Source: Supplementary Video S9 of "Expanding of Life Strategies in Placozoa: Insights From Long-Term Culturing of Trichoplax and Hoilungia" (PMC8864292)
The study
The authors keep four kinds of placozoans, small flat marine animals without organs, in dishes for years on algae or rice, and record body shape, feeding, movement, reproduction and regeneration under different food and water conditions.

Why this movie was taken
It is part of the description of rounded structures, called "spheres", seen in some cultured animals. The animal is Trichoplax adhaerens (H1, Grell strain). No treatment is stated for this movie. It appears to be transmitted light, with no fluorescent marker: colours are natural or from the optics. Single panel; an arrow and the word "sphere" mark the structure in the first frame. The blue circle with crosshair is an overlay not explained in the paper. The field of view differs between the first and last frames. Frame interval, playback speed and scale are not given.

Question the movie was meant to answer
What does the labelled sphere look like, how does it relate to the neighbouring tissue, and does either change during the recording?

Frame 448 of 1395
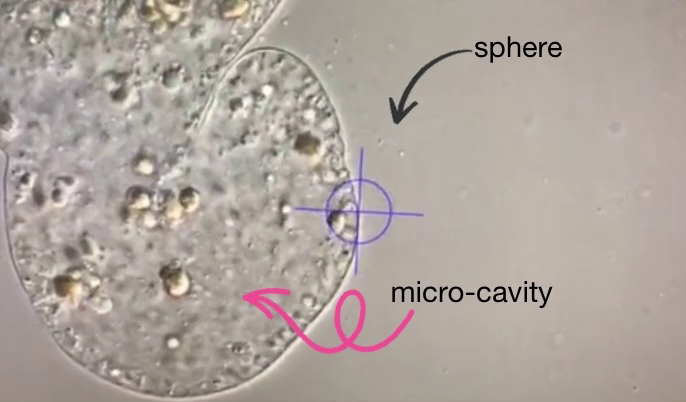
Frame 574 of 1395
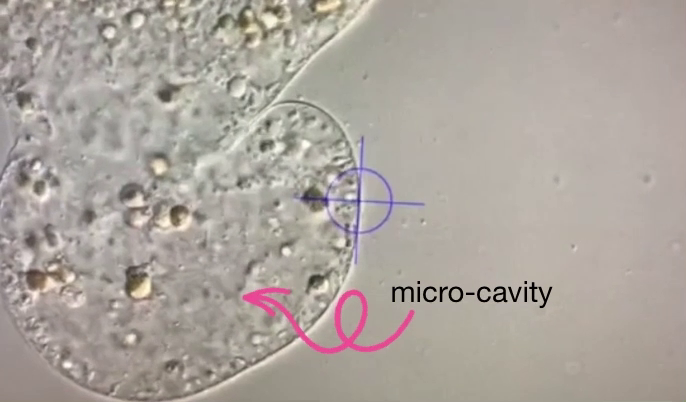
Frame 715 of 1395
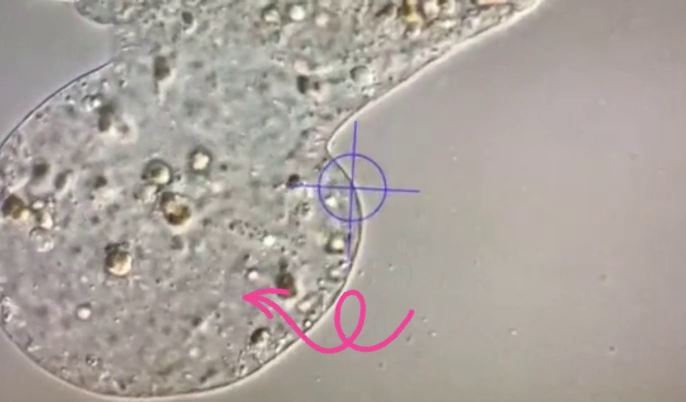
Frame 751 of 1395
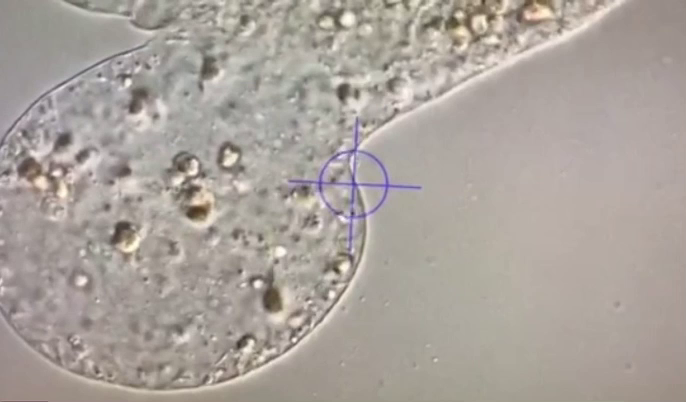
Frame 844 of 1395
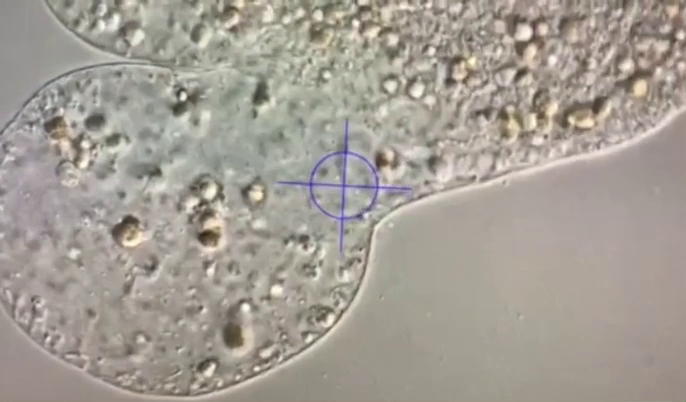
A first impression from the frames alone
The cluster ends more spread out than it began, with straight thin lines visible in the widened gap. The sphere's folds, notches and contacts reverse, but the cluster does not return to its first compact form. Its two halves draw into overlap near 715 and are furthest apart at the end. By eye, the distance between the same two members is roughly a quarter greater at 1353-1393 than at 274. As the gap widens from 1273, short, straight, sometimes crossing lines appear between and beside the inclusions and move with them. This suggests slow, partly irreversible remodelling within an otherwise elastic lobe. The lines may be stretched fiber-cell processes, which are known to branch between cells, but needle-like particles or ingested debris could look similar.

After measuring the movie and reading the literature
Cell cluster spreads mostly as its lobe stretches
In one film of a hollow "sphere" on a Trichoplax, a cluster of cells with brown inclusions spreads apart towards the end, mostly because the surrounding tissue is stretched, with a small extra part left unexplained, and the fine lines beside it look like cell processes the source paper already shows.

Three tests could not be run: whether the cluster recovers, whether its members lie at different depths, and what the lines are made of. Everything here is one cluster in one sphere in one movie.

The sphere is a hollow lobe on a Trichoplax. The first reader saw its central cluster end more spread out, with thin lines in the gap, and suggested slow, partly irreversible remodelling. The spreading is real. The two ends stay about 40-50 px apart until about frame 1250, then separate to 63 px at the last frame. Corrected for a 7% rise in the reticle size since frame 274 (assuming a fixed eyepiece reticle), the net increase is 27%. The drawing together near 715 involves one pair, B-D, not the whole cluster.

Most of the late change follows the tissue. Patches around the cluster predict 1.40 of an observed 1.55, and the tracker passes a synthetic stretch test. Of six pairs wholly outside the cluster, four grew and two shrank, as in a directional stretch, but none grew as much as the cluster. So the reader's condition for refutation, the same factor everywhere, is not met.

Several results count against a purely passive account. The observed separation exceeds the local prediction in 11 of 11 intervals and the global one from 4 of 4 reference frames. The excess is 11%; four of five control pairs show less, and the only larger one shares body A. Controls without A are all slightly below one. B-D misfits most. Body A therefore seems to move relative to its surroundings. It may lie at another depth, which a turning hollow lobe would show as parallax, or it may truly slip. The early excess, when the cluster was not widening overall, also hints at bias in the method. "Irreversible" is untested because the film stops during the stretch.

The lines exceed background at 1273-1312, but fine lines are visible by eye from 1114 and less surely earlier. The one by B keeps a length of 25-30 px while the gap grows, so stretching is not shown, and this constant length favours needles or debris as a rival. They still look most like the thin processes marked in Fig. 8 of the source paper, and branching fiber-cell processes are described in PMC8639732.

Repetition is untestable: 0 of 4 other movies opened resolve the event. What is new is only a measurement in one lobe. The components are known, and the small excess at A is the one open point.

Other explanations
1. Local or partly irreversible remodelling of the cluster adds to the stretch: 0.12. For: points a-d above. Against: most of the change is predicted by the tissue; irreversibility is untested.
2. Tilt or depth parallax of A and B against the wall as main cause: 0.1; as contributor, likely. For: A carries the positive excess in 3 of 3 tests with non-touching partners (A-D, A-F, A-E), as expected if A lies at another depth. Untested.
3. Magnification as main cause: 0.03. Reticle radius is nearly flat after 715, when nearly all the spreading happens.
4. Lines are needles, algal debris or long bacteria: 0.2. For: length of the line by B is about constant and does not follow A-D. Bacteria in Image8 are short to filamentous rods. Against: similar thin processes are marked in Fig. 8.
5. Lines are compression artefacts: 0.1. For: no clear excess over background before 1273 in most frames, nor at 1354. Against: above background at 3 of 3 frames sampled from 1273 to 1312, and they move with the inclusions by eye.

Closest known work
Nearest, opened: PMC8864292 (source). Same: spheres, brown-inclusion fiber cells, thin processes. Differs: stills, no deformation measured.
Opened: PMC8639732 (fiber cells, Sci Rep 2021): long branching processes contacting other cells, which extend and retract in dissociated cells; their role in body shape is left open. Differs: no strain measured inside a sphere in the passages read.
Opened: PMC11747439 (2025): describes spheres and fiber cells with long processes; no movie measurement in the passages read.
Left as new: only the measurement, in one cluster, that the late spreading mostly follows tissue strain with a small excess at A. Searches found no report of this.

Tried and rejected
Global affine from E, F, H, J: residuals 1.6-8 px; from 274 only three points, exact by construction. J before 844 dropped after misses of 37.5 and 13.1 px. Local strain at 274-637 had residuals up to 6.8 px. Ridge detector before 1195 often picked inclusion edges; bright-line lengths of 16-36 px show no reliable trend. My first draft said that pairs outside the cluster grew by the same factor and that the excess lay within control scatter: the first was wrong (those pairs include A or D) and the second holds only through a pair that shares A. Both are corrected here. No obvious cut or frozen frame in the sampled frames.

